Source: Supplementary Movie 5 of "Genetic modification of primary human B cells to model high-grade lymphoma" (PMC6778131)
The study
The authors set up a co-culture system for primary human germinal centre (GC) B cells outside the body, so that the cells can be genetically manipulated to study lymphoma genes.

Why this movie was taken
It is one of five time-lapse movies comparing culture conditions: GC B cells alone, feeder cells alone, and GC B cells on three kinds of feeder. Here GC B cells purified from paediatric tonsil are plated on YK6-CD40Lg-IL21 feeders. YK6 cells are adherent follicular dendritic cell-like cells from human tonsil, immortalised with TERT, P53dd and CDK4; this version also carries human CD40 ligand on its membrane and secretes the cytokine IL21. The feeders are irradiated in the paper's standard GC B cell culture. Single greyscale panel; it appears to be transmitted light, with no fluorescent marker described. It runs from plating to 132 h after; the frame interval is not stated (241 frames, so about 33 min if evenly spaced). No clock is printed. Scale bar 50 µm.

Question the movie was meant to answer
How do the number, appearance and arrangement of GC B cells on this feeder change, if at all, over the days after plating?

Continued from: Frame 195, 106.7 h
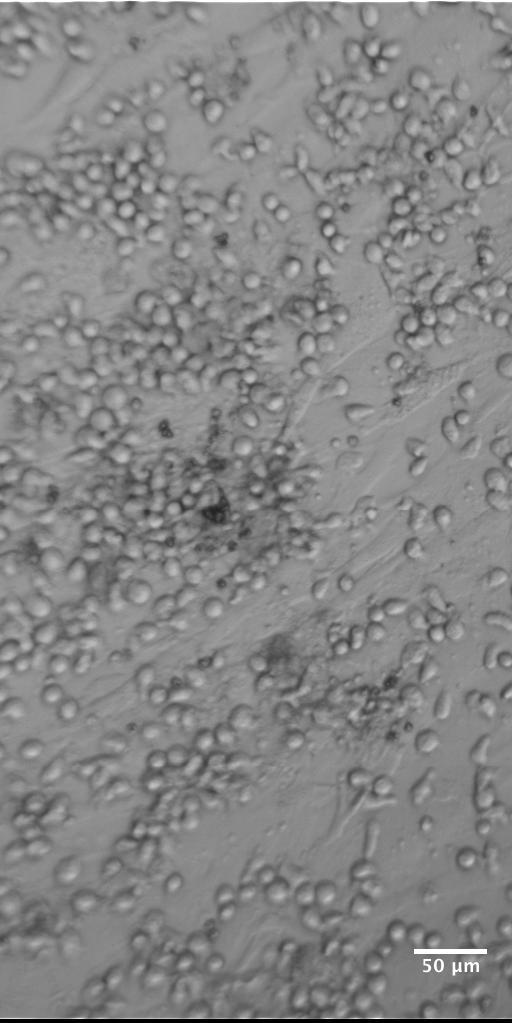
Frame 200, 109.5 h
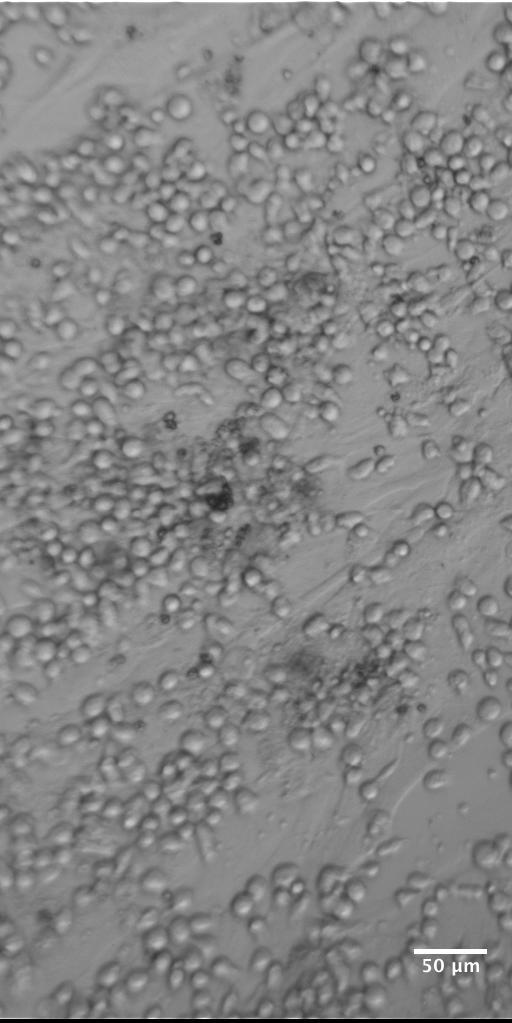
The B cells are still gaining ground while redistributing as a mobile population, opening some crowded sites and filling more. The compact upper-left cluster begins loosening by 107.2 h. By 109.5 h blasts extend beyond it in a nearly continuous sheet, narrowing the bare strip toward the group above the debris. Some cells are stretched to over 20 µm, a shape that fits crawling. On the right flank of the darkest pile, packed cells thin to expose flat feeder, while the left flank stays crowded. Across the whole field, cell-free feeder surface falls from about 40% to 35%, so exchange between sites is not the whole story. Proliferation and immigration could both supply the gain, and no cleavage is resolved.

The string of dark remnants gathers again by 108.9-109.5 h, and its lower knot moves about 20 µm rightward while a small debris cluster nearby barely shifts. The neighbouring straight feeder process disappears from view over the same hours, so renewed feeder traction is likelier than layer drift, though crawling blasts could also push debris.

The forked structure, probably a feeder, lengthens by 107.2 h and carries a line of blasts at 107.8 h. By 108.4–108.9 h it has lost most of them and is a thin thread with bead-like swellings, as a retracting process might be.

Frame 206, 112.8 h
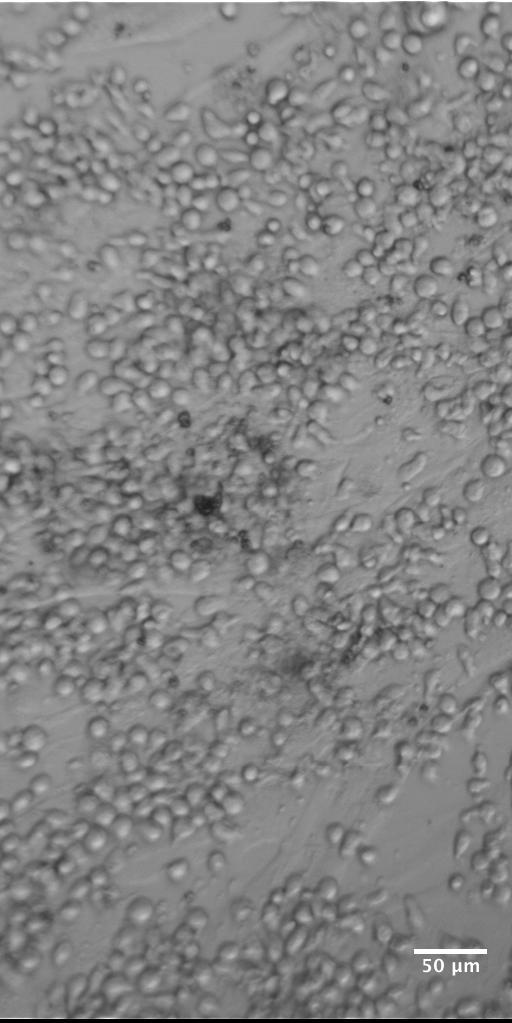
The B cells are covering the stroma faster than in the previous few hours while still exchanging places across it. Cell-free feeder surface falls from about 35% to 27% of the field, most steeply on the right. The sheet spreading from the upper-left cluster does not close the gap to the group above the debris: blasts vacate part of its left side by about 111 h, and the group above the debris packs into a denser mound by 112.8 h. Blasts also fill the formerly sparse feeder surface above and right of the lower-right debris, as singles, pairs and irregular, stretched cells. Such local filling within about 3 h is better explained by crawling, while the wider gain fits continued proliferation, immigration or both. No cleavage is resolved.

Local pulling on the feeder layer continues. The darkest pile is drawn into a thin upward spur at 110.5-111.7 h, then shortens again, and it shifts about 8 µm left while the small debris cluster above it moves about 10 µm right. Opposed movements fit uneven feeder traction, though blasts could push too. The forked structure is gone by 110.0 h, flattened or retracted.

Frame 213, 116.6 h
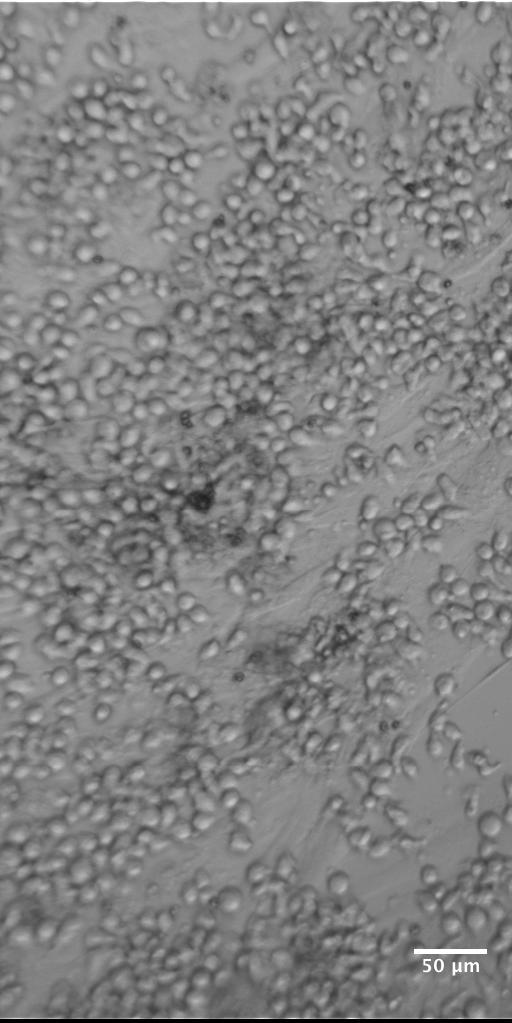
The B cells are covering more of the stroma, apparently by adding cells as well as trading places. Blasts fill the feeder surface left of the group above the debris by 116.0 h, though a bare patch still separates them from the upper-left cluster. They also bridge much of the strip below and left of the darkest pile by 114.4-115.5 h, while feeder on its right side stays exposed. Small blasts of about 10-12 µm gather on the sparse feeder to the right of the pile, and a compact group forms below them by 116.6 h. Such hourly shifts need crawling. The wider filling fits continuing proliferation under CD40L and IL21, but no cleavage is resolved and immigration remains possible.

At the lower-right debris, a thin dark process stands out at 114.4-115.0 h. Dark streaks and elongated cells then line up there by 115.5-116.0 h and become less ordered by 116.6 h. A feeder process under tension probably aligns them, with blasts crawling along it as an alternative or an addition. The darkest pile barely moves, so any such traction is local.

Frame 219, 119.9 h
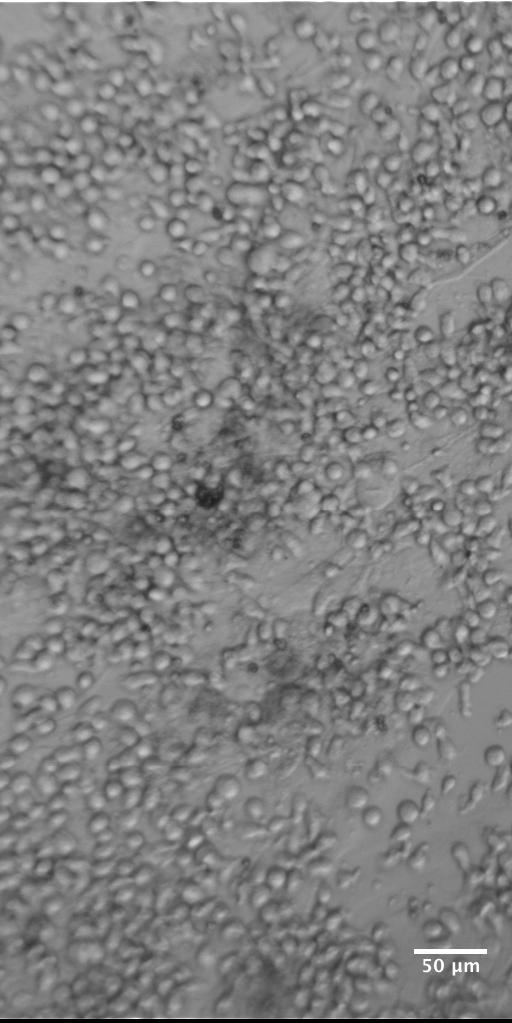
The B cells keep filling the stroma, and the newest occupied ground is feeder surface that had stayed exposed. To the right of the darkest pile, the feeder is still bare at 117.7-118.2 h, then collects many small and medium blasts by 119.3-119.9 h, leaving a narrower open strip below the pile. Blasts also close gaps in the lower half, where many are stretched as if crawling. Left of the pile, blurred, overlapping cells suggest stacking, so visible cells may underestimate the population. Hourly filling requires migration, while continued proliferation under CD40L and IL21 probably supplies the wider gain; no cleavage is resolved.

The gap below the upper-left cluster persists, as does sparse ground at the lower right, so occupancy remains uneven, perhaps following feeder contact.

The darkest pile creeps about 6 µm right while the small cluster above it moves a similar distance left, again fitting local feeder traction, though blasts could push them. A pale, rounded body about 30 µm across appears right of the pile at 119.9 h, possibly a swollen feeder.

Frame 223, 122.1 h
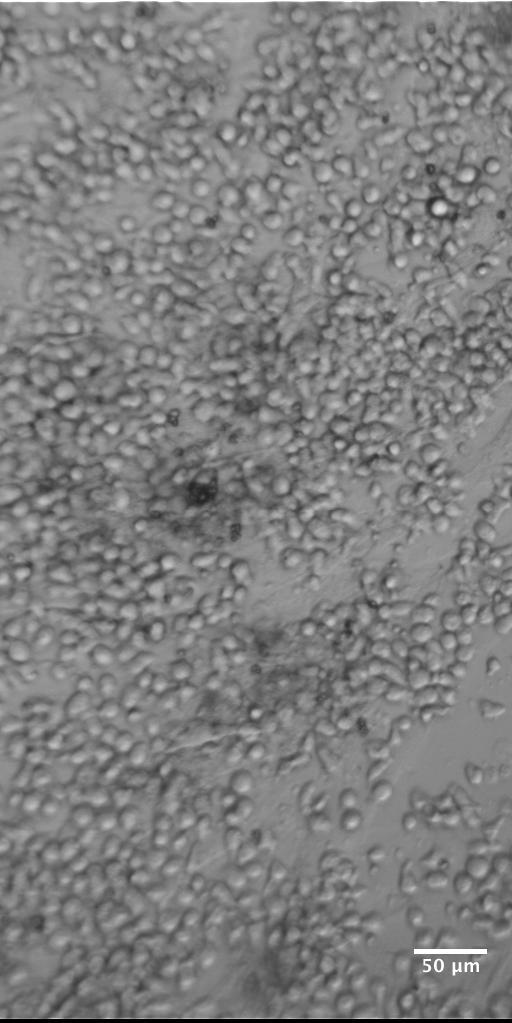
The B cells are redistributing into bands along the feeder surface, filling old gaps while abandoning other ground. Upper-left blasts spread into the strip that had separated them from the group above the debris; singles and small groups now occupy much of it, though bare patches remain. At the lower right, blasts leave an oblique open lane by 121.0-121.5 h and pack along its upper border by 122.1 h. Right of the darkest pile, blasts thin out at 120.5-121.5 h, then partly return. Such rapid reversals need crawling; they hide any gain from division, and no cleavage is resolved.

The pale body right of the pile is gone by 120.5 h, so a swollen feeder remains only a guess. Thin straight processes appear beside the pile by 121.5-122.1 h, and another below the lower-right debris at 122.1 h, probably feeders under tension. A highly refractile, round cell beside dark remnants in the upper right could be dying, dividing or lifting off.

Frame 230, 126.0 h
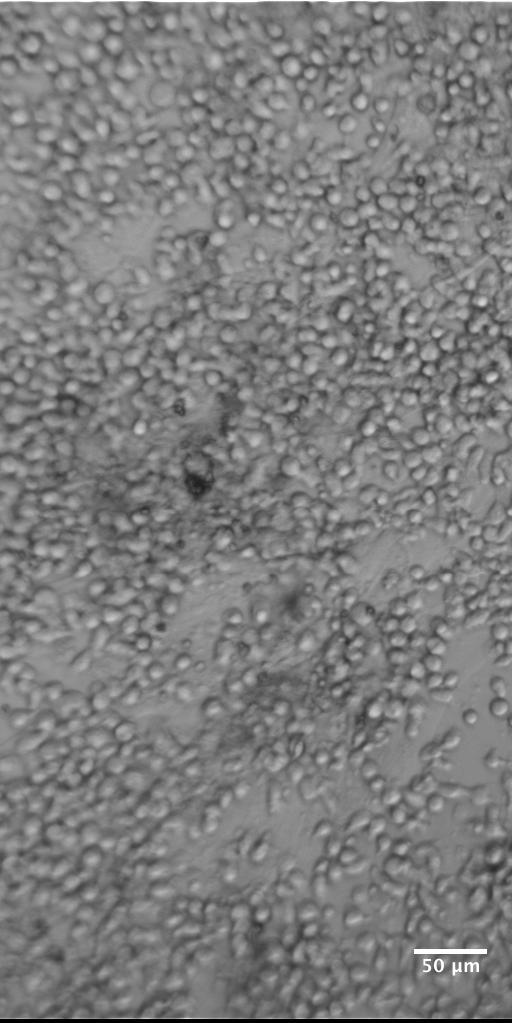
The B cells remain crowded and mobile, and they still gain ground slightly faster than they give it up. Cell-free feeder surface falls from about 17% to 13% of the field, so the population has not reached a plateau, although little open surface is left to fill. Short chains cross the bare ground at the lower right by 124.3-126.0 h, and blasts also occupy the right end of the oblique lane; this corner supplies much of the gain. Meanwhile, patches of feeder surface are exposed in the upper left and lower centre by 126.0 h. These shifts within hours need crawling. Continued proliferation under CD40L and IL21 fits the net gain, but no cleavage is resolved, immigration is possible and stacking still limits counting.

The highly refractile cell in the upper right is gone by 122.7 h while the remnants beside it stay, so it probably moved or lifted off, though death is not excluded.

The feeders still seem to tug locally. A diffuse granular patch above the lower-right debris moves up by roughly 25 µm, leaving a gap, while the darkest pile barely shifts. A pale round body about 17 µm across sits against that pile at 126.0 h, perhaps a blast resting on dead material.

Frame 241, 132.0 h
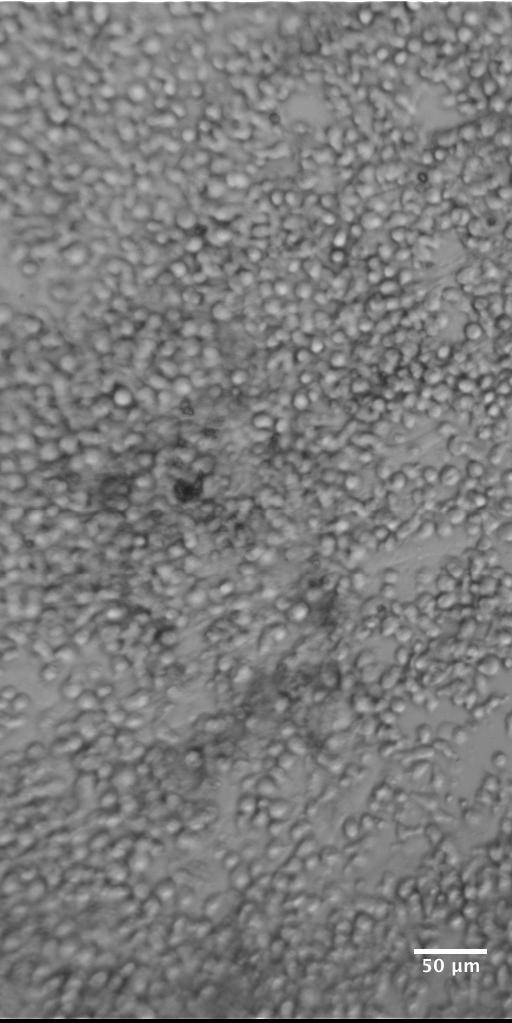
The B cells end the movie as a dense, mobile population that survived early loss and then expanded on the feeders. Blasts close the upper-left gap, vacate it again by 128.7 h and largely refill it by 132.0 h. An oval of feeder exposed below the darkest pile at 128.7-130.9 h is mostly occupied by the end. These reversals require crawling. Coverage still rises, from about 87% to 90% of the field, at roughly half the rate of the preceding hours. That slowing is expected when little open surface is left and does not show that division has slowed. No cleavage is resolved, and stacking hides the true count.

The pale body on the pile is gone by 127.0 h, fitting a passing blast. The debris below and right of the pile moves roughly 15–20 µm rightward while the pile shifts about 7 µm left, again suggesting local feeder traction, though blasts may push it.

Over 132 h, the sequence of clustering, attrition, blast growth, division and spreading fits rescue and proliferation driven by CD40L and IL21. This movie alone cannot separate their roles from the feeder's own contribution.

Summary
The culture imitates a germinal centre: follicular dendritic-like feeders provide the surface, while CD40 ligand and IL21 replace T cell help. In other work, these signals support B cell survival and division. At plating, several hundred small B cells, about 8 µm across, lie scattered. By 16.5 h they have gathered along feeders, through adhesion and probably feeder movement. Between about 33 and 50 h, many are lost from view or seem to become dark remnants, while a minority enlarge into blasts of 11-18 µm. One blast, followed in every frame, becomes two cells at 48.4 h, and both daughters divide again by 57.2-58.3 h, a cycle of about 9-10 h. This fits the two to four divisions a day estimated for germinal centres in vivo [PMC7614509]. Similar one-to-two replacements occur at 66.6, 74.8, 81.4 and 88.0 h, although cleavage always falls between frames. Blasts then spread across the stroma, cluster and disperse within hours, and cover about half the field by 100 h. By 132 h they cover about 90% and are partly stacked. The feeders meanwhile round up, retract and probably pull on debris.

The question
The movie answers this clearly in direction, but only partly in number and cause. B cells first decline, then expand: the 72.6 h frame has far fewer intact cells than 0 h, 100.1 h has many more than 72.6 h, and 132 h is densest. Coverage rises throughout the second half, slowing only as open surface runs out, so no plateau is shown. Appearance changes from small and round to enlarged blasts, then to mixed round and stretched cells. Arrangement changes from scattered, through feeder-bound clusters, to a nearly continuous population with shifting gaps. Stacking and immigration prevent true counts or a population division rate.

The companion movies help with cause, at one field each. B cells alone barely cluster in the first 16.5 h and become small, dark remnants. On plain YK6 they gather on feeders but show no comparable expansion. On YK6-CD40Lg a few compact colonies grow but most of the layer stays open. Early gathering therefore needs the feeder but not CD40 ligand, colonies appear with CD40 ligand, and filling of the field appears only when IL21 is added.

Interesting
1. A few blasts seem to found the late population. This could reflect selection of a fit subset, so the culture might lose clonal diversity. I am fairly sure of the bottleneck in this field, and of one blast giving four cells by 58.3 h, but unsure of later clonality, because cells mix and enter from outside. Barcoding or immunoglobulin sequencing at 0, 72 and 132 h would test it.

2. Many cells look smaller at 132 h, around 10 µm, than the 15 µm blasts common at 72.6 h. They may be dividing faster than they grow, differentiating or running short of nutrients. Confidence is moderate for size and low for cause. Cell volume, dye dilution, CD38/CD138 staining and medium replacement would separate these.

3. Dark remnants persist to 132 h, and blasts repeatedly gather beside them. In germinal centres, tingible body macrophages clear dying B cells [PMC7614509]; their absence here could explain the persistence, and remnants persist in the culture without feeders too. The gathering may instead reflect feeder contact. I am confident of persistence, but not of attraction. Apoptosis dyes, added macrophages and tracking around transplanted debris would test both.

